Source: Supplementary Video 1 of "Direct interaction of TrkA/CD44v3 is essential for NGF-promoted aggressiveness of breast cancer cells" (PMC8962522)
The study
The authors ask how the membrane glycoprotein CD44 (variant v3) and the nerve growth factor (NGF) receptor TrkA work together in breast cancer cells, using a peptide that mimics part of CD44v3, and test effects on signalling, growth, migration and invasion.

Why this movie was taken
It is the control for the mimetic peptide. An MDA-MB-231 cell (human triple-negative breast cancer line) expressing kinase-dead TrkA, which cannot be phosphorylated, is given a scramble peptide and NGF (100 ng/ml). It carries a RhoA FRET biosensor (CFP/YFP). Colour shows FRET signal, a readout of active RhoA, from low (blue) to high (warm colours to white). Cells were on collagen I in low serum; confocal, 63x objective. The red-framed inset at lower right appears to enlarge the white box. Printed clock 0 to 44 min, 45 frames, so about 1 min apart; 0 is presumably NGF addition, but this is not stated. Scale bar 10 µm.

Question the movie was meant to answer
Does the level or the location of RhoA activity in the cell change over time after NGF with the control peptide, and if so when and where?

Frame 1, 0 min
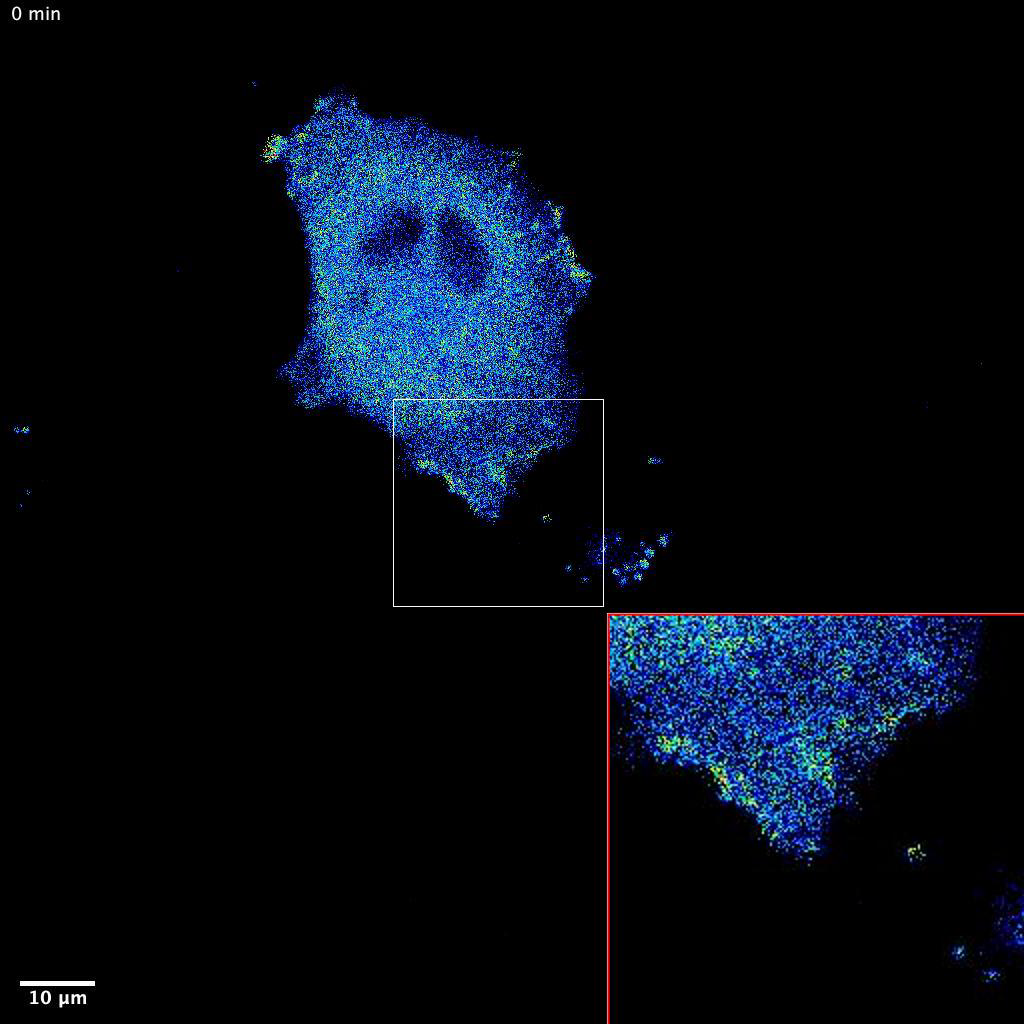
This is a spread, adherent MDA-MB-231 breast cancer cell on collagen I. Its RhoA is a membrane-associated switch: GEFs load it with GTP, GAPs turn it off, and active RhoA drives actin assembly through formins and actomyosin contraction through ROCK. Normally NGF makes TrkA dimerise and phosphorylate itself. Here the kinase is dead, so any RhoA response should travel by a phosphorylation-independent route. Earlier work in this cell line found that NGF brings CD44 to TrkA even when the kinase is dead, and that p115RhoGEF joins them; it also found RhoA already active in kinase-dead cells without NGF, and raised further by NGF (PMC4496399). The scramble peptide should leave that partnership intact, so this cell shows what NGF can do through it.

At the start, RhoA activity reads low to moderate through the cytoplasm. It is strongest around the two dark ovals, probably two nuclei or nuclear lobes that exclude the sensor, and weaker toward the thin margin. If the map shows FRET intensity rather than a ratio, cell thickness could explain part of that gradient. Small hotspots already sit along the cell border: on the pointed protrusion in the box, along one flank, and on a knob at the opposite end. The cell therefore begins with some local RhoA activity at its edges, probably where the cortex is ruffling or retracting, and NGF's effect must be judged against that baseline.

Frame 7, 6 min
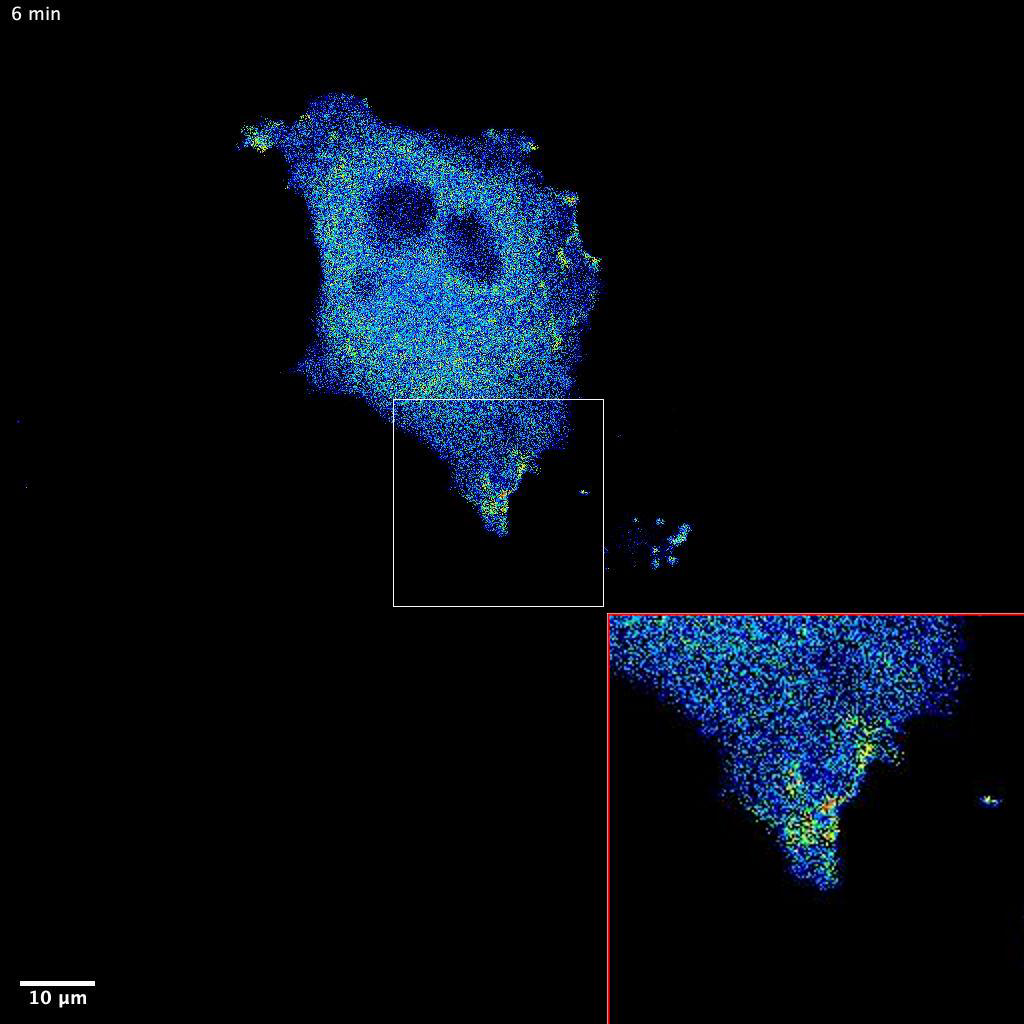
The cell redistributes its RhoA activity along the edge rather than raising it overall: the cell body stays at about its starting level, while hotspots in the boxed protrusion come and go within a minute or two. At 1-2 min active RhoA lines one flank of the protrusion. That flank then draws inward as activity gathers near the tip by 3-4 min, as expected if ROCK-driven actomyosin were pulling in the edge. At 5 min the tip pushes out with little signal, and by 6 min strong activity fills the narrowed tip and its opposite flank. The tip ends about 2 µm further out.

The lateral border behaves similarly, with bright ridges peaking at about 2-4 min and thin, low-activity lamella now lying beside them. RhoA is probably helping the cortex cycle between protrusion and retraction, although folded ruffles could brighten an intensity map. Without a pre-NGF record, this early shift toward the tip cannot yet be credited to NGF.

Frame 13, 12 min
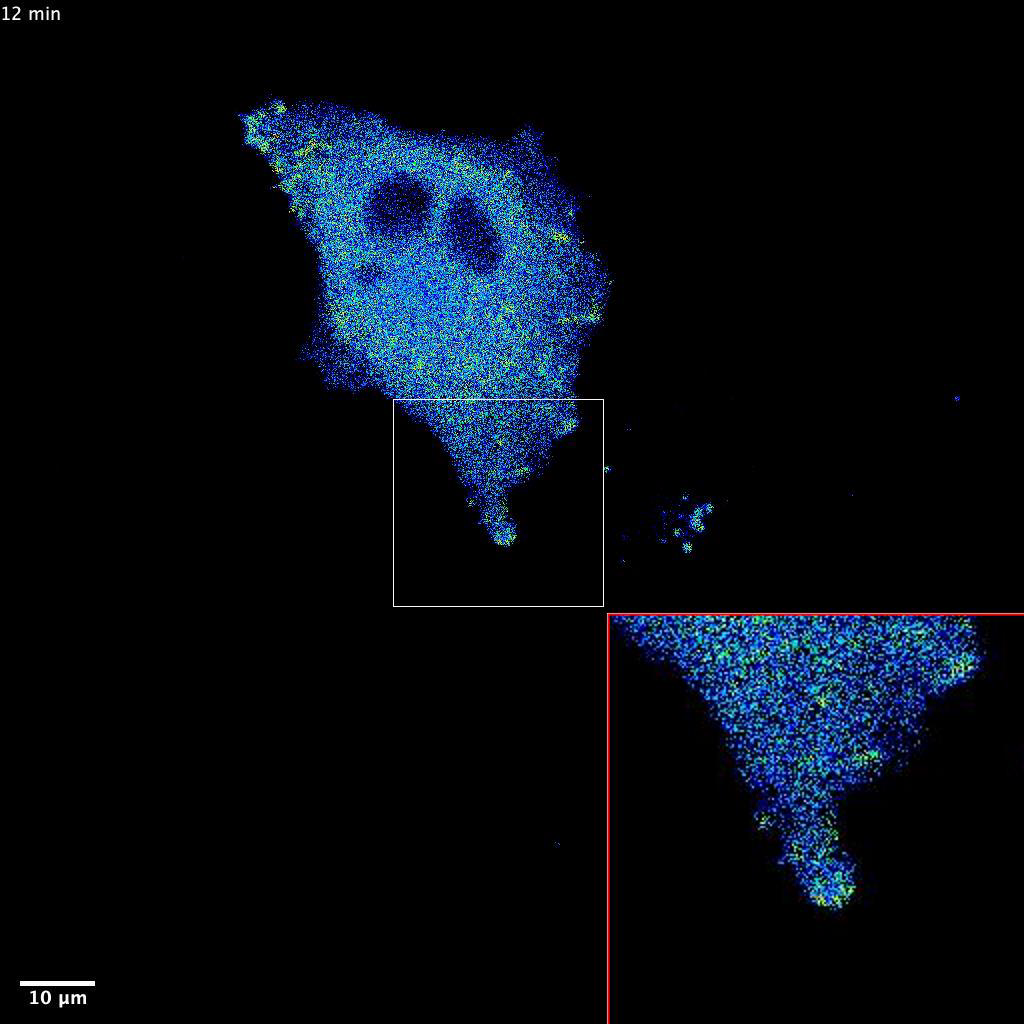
The cell is remodelling its protrusion into a thin stalk with a rounded end, and RhoA activity moves outward with that change. At 6-7 min activity sits at the base of the narrow tip. From 8 min on it is mostly at the very end, while the sides behind draw in to form a neck. The end knob is brightest at 11 min, when the neck is thinnest, and dimmer by 12 min. The tip gains only about 1-1.5 µm, so narrowing outpaces extension. Probably RhoA-ROCK contraction squeezes the sides while the adhesive tip holds; a bleb-like swelling or a tethered retraction fibre would look similar, and a thick knob could brighten an intensity map.

At the opposite end, the isolated knob becomes a broader corner with active RhoA along its adjoining flank, while the ridges on the far lateral border weaken. The cell body stays near its starting level, so RhoA is still changing place rather than rising overall.

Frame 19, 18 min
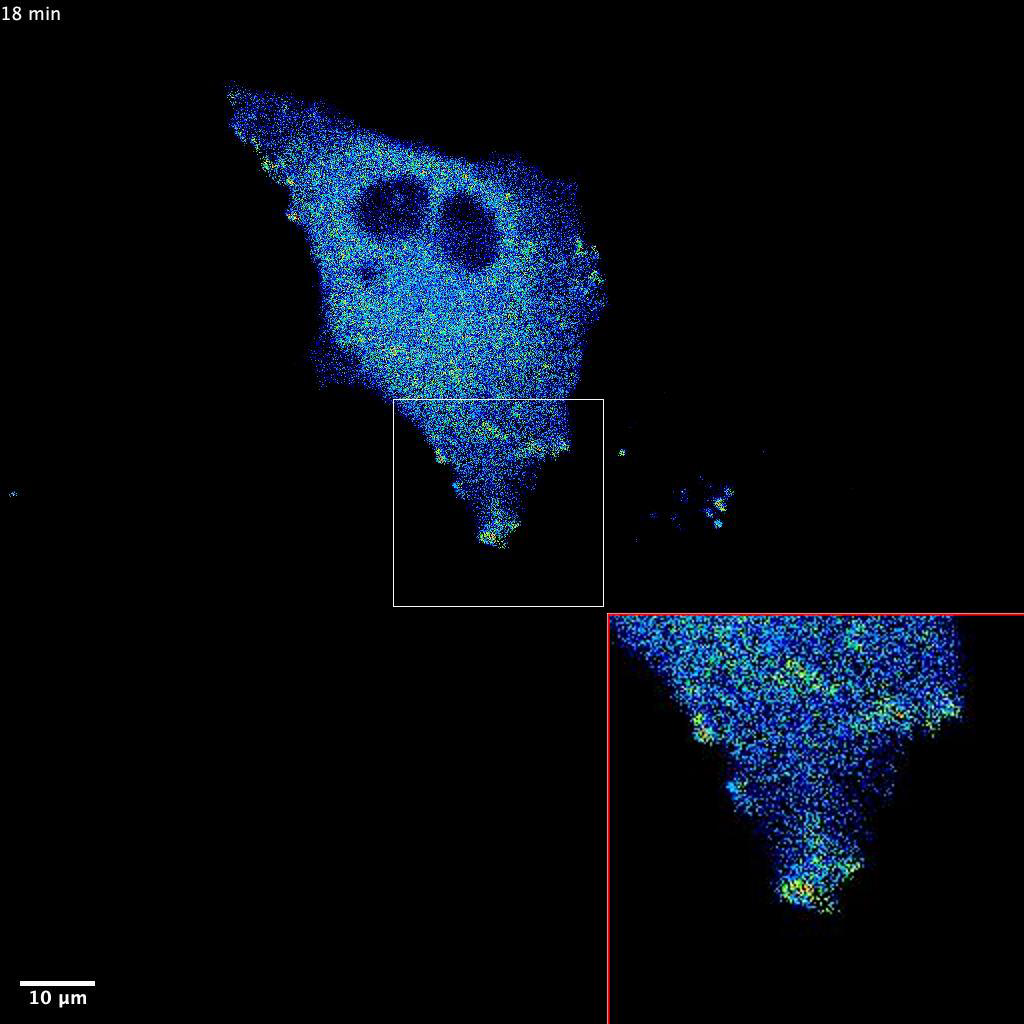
The cell pinches its thin stalk once more and then refills it with lamella, while RhoA switches on strongly at the tip. The neck widens at 13 min, narrows again to about 3 µm at 14-15 min, and by 16-18 min thin, low-activity lamella has spread beside it to roughly double its width. Rac-driven actin assembly is a likely cause of the refilling, but this sensor cannot show it. Both narrowings were therefore reversible squeezes rather than lasting stalk formation.

The tip reads near its starting level at 13-15 min, jumps to its brightest at 16 min, and weakens again over 17-18 min. It barely advances, so it is probably held by adhesions. Behind the tip, RhoA activity lines one flank at 13 min, then appears as a band further inside at 14 min and as spots or arcs across the base at 15-17 min. This suggests a ruffle folding back or riding retrograde actin flow, and a fold could itself brighten an intensity map.

The lateral border flares again at 13-14 min and 16-17 min, so its ridges were not gone for good. The opposite corner extends about 3 µm as a thin sheet with little activity at its leading edge, leaving hotspots along the flank behind. The cell body stays near its starting level.

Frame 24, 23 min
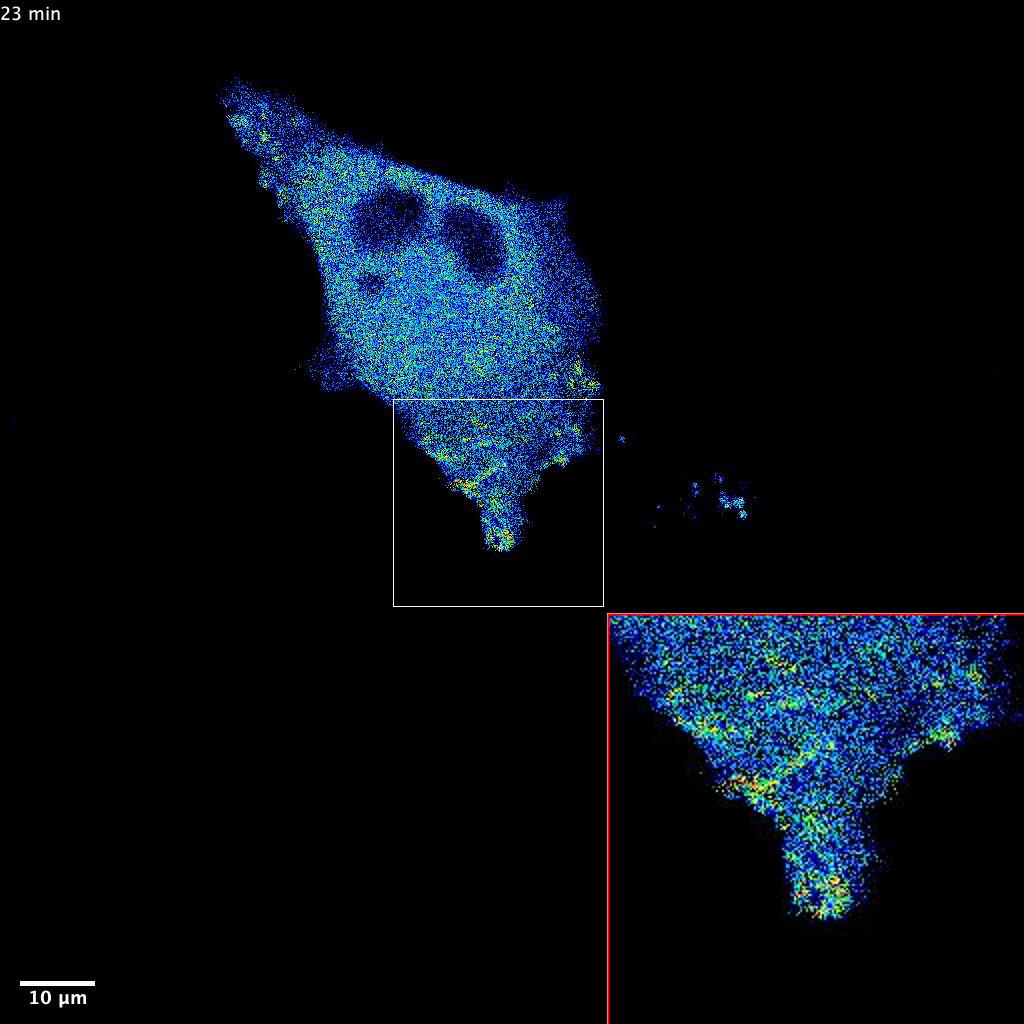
The cell fires its strongest burst of RhoA activity at the protrusion tip and then shifts activity back toward the base. The tip signal builds from 19 min and peaks at 21-22 min, when the end swells into a blunt knob and reads as high as or slightly higher than the thick cell body, about twice its starting share. It falls by 23 min but stays above its early level. A GEF-driven burst cut short by GAPs or actomyosin feedback would fit, though a thicker knob would brighten an intensity map too. Peaks near 11, 16 and 21-22 min are too few to establish a rhythm; at the leading edge of other MDA-MB-231 cells, RhoA bursts come about once a minute (PMC7380942), too fast for frames a minute apart.

At 22-23 min active RhoA gathers along one flank and in bands across the base, while the tapering lamella draws in slightly and leaves a straight-sided stalk. Flank contraction may be squeezing it, but by only about 1 µm, much less than the earlier pinches; the tip gains only about 0.5 µm.

Beside the nuclei, the thin lamella retracts up to 4-5 µm without strong hotspots, so pull from elsewhere or lost adhesion may drive it. Border activity now lies nearer the protrusion, with no clear rise in the cell body.

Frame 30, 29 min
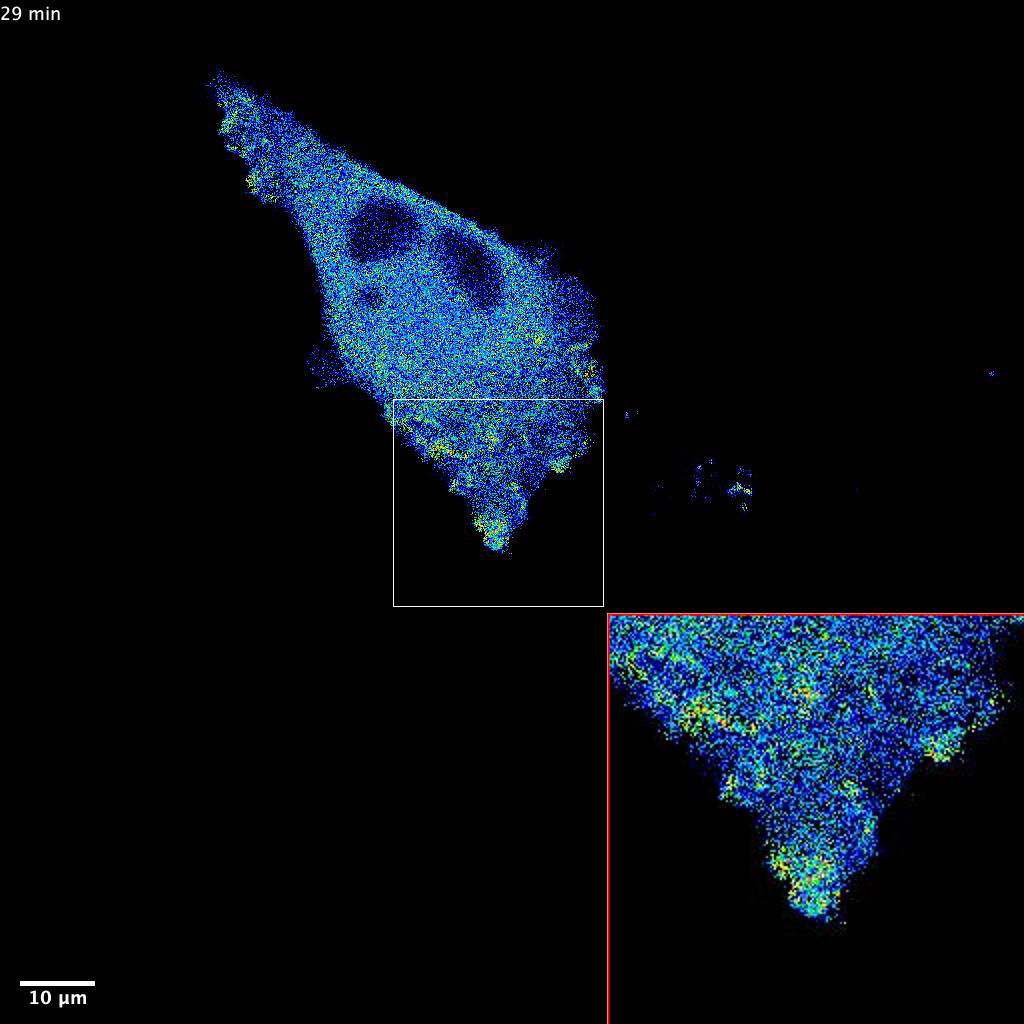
The cell pulls in the margin beside its nuclei and shifts its contents toward the boxed protrusion. That margin withdraws up to about 6-7 µm, mostly by 27 min, leaving a straight edge toward the opposite corner; the spread area falls by about 7%, and the nuclei move roughly 2-3 µm toward the protrusion. Actomyosin tension between adhesions is a likely driver, but the retracting edge has no strong RhoA hotspots, so low-level activity or adhesion loss may suffice.

RhoA stays active at the protrusion tip from 24 to 29 min without a clear dip, at a steady level below the 21-22 min burst. GEF input and GAP removal may therefore be close to balance there. The tip edges out by just under 1 µm by 27 min and slips back by 29, while lamella broadens its base and turns the straight stalk into a cone.

The flanks fluctuate more: activity flares on the lateral shoulder at 24 min, fades by 27, returns at 28 and shrinks to a small spot by 29, while the other flank brightens at 27 min. Folding ruffles could contribute. The cell body shows no clear rise.

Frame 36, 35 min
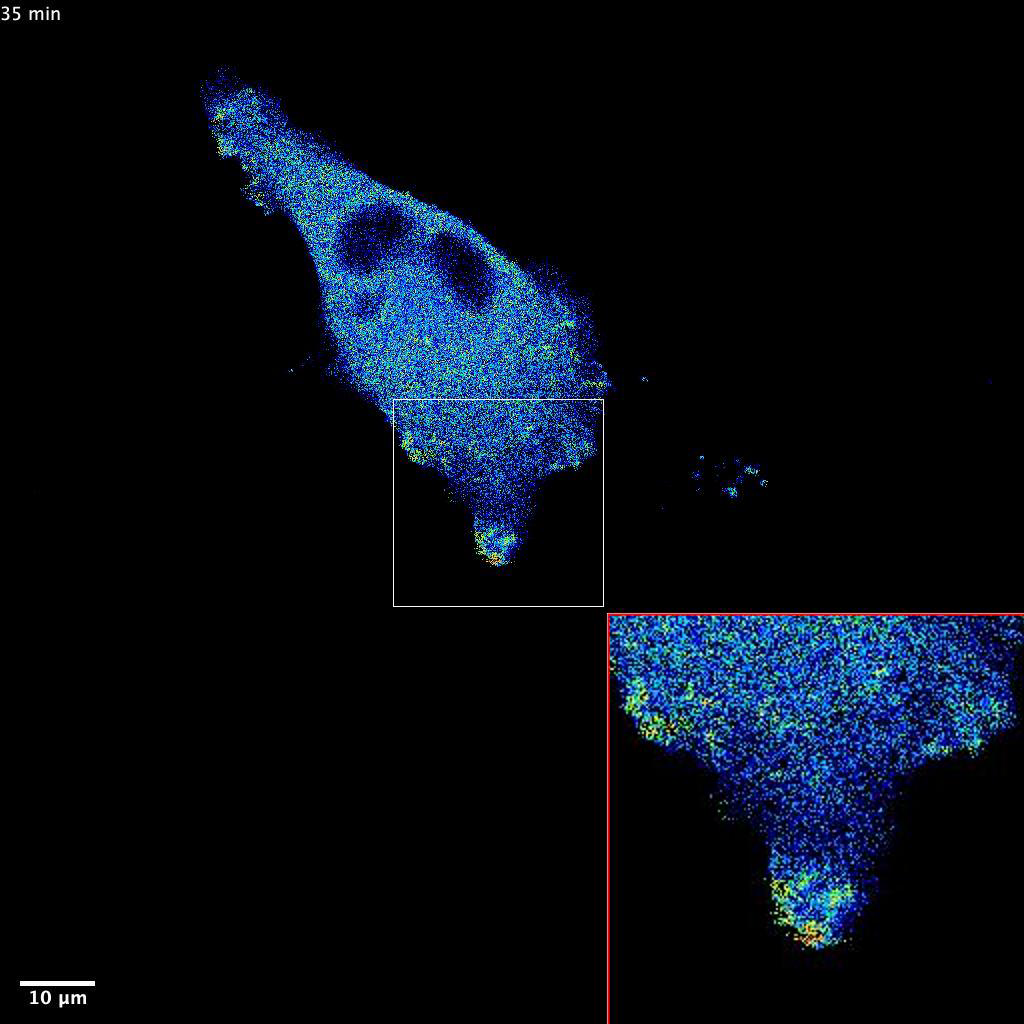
The cell keeps RhoA active at the protrusion tip and, by 35 min, confines it there more sharply. Activity forms a band just behind the tip at 30 min, follows its flanks at 31-32, and reaches back along one flank at 33. It fills the rounded end at 34 min, then concentrates at the very tip and knob margins. The sharp contrast at 35 min comes mainly from the stalk behind, which drops by about a third while the tip keeps its usual level, so RhoA is switched off behind the tip, or that lamella thins, rather than the tip gaining. The tip signal never clearly lapses, which looks like a persistent zone that rearranges internally.

The tip gains about 2 µm, most of it by 33 min and nearly half of it recovering the ground lost by 29 min. RhoA-formin actin assembly could help push it, since RhoA pairs mainly with the formin DIA at MDA-MB-231 leading edges (PMC7380942), while ROCK contraction shapes the neck; the sensor cannot separate these, and a thick knob behind a thin stalk could exaggerate the contrast.

Active RhoA also marks the two shoulders at the stalk's base. The opposite end fans out slightly and lights up with hotspots at 32-34 min, so activity is not exclusive to the protrusion. A small low-activity lamella on the flank between the nuclei and the protrusion largely disappears. The cell body still shows no clear rise.

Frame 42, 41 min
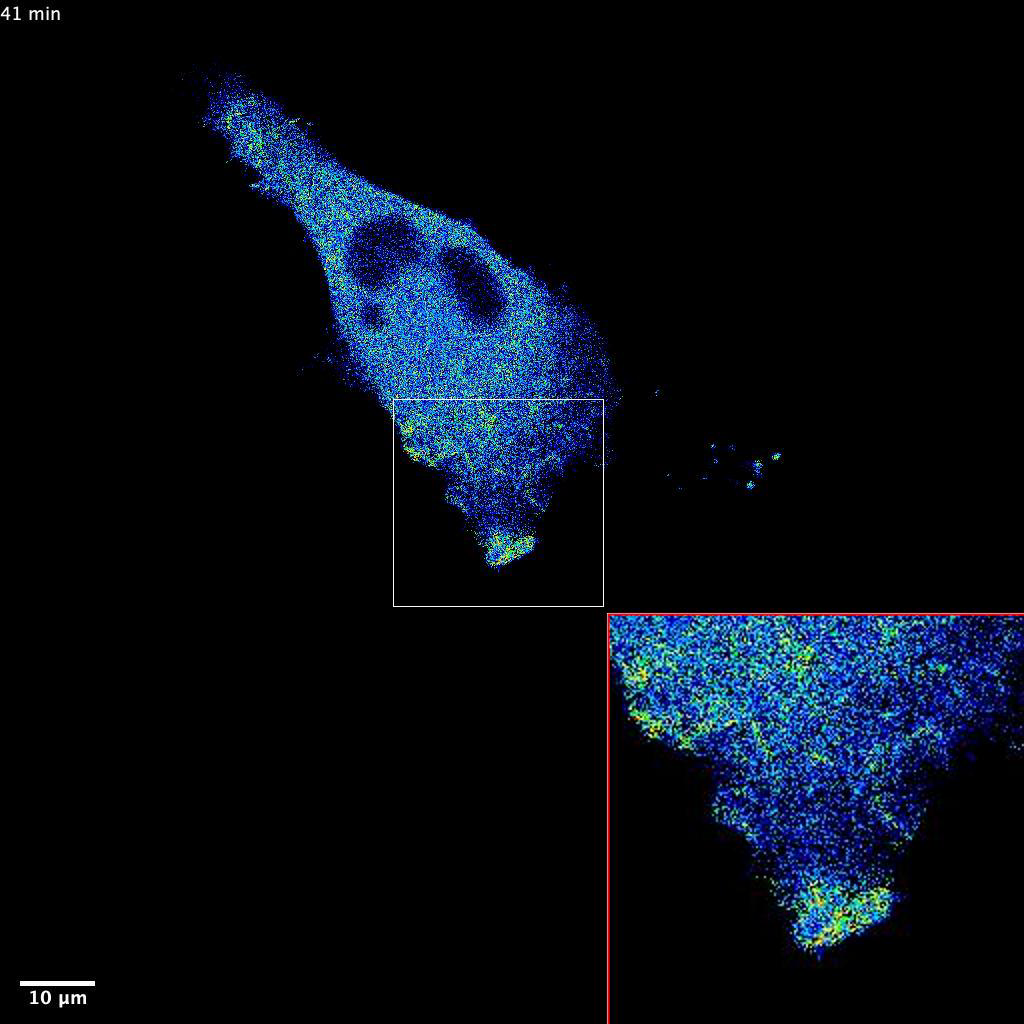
The cell undoes the sharp tip confinement of RhoA seen at 35 min, then restores it. At 36 min activity forms a band just behind a nearly silent tip as the stalk widens into a cone. By 37 it runs along one flank and an internal streak, and at 38 it is weaker and more diffuse. Activity returns to the very end at 39, outlines the knob at 40 and fills a blunt, wedge-shaped tip by 41. Probably a ruffle folds back and the tip cortex then reactivates RhoA, though folding alone could brighten an intensity map. The persistent zone is therefore the distal few micrometres, not the extreme tip. The tip holds the length it gained by 35 min but adds almost nothing, so its advance has stalled.

The lateral margin replaces its bright ridges with a smooth, low-activity lamella that spreads up to about 2 µm outward, probably Rac-driven, while the base shoulder on the other side keeps flaring and is strongest at 39-40 min. The opposite end narrows; it still has hotspots at 36-38 min but they are faint by 41. The nuclei move about 2-3 µm toward the protrusion, consistent with contraction drawing the body forward. The cell body shows no rise, and reads slightly lower than at the start from 39 min.

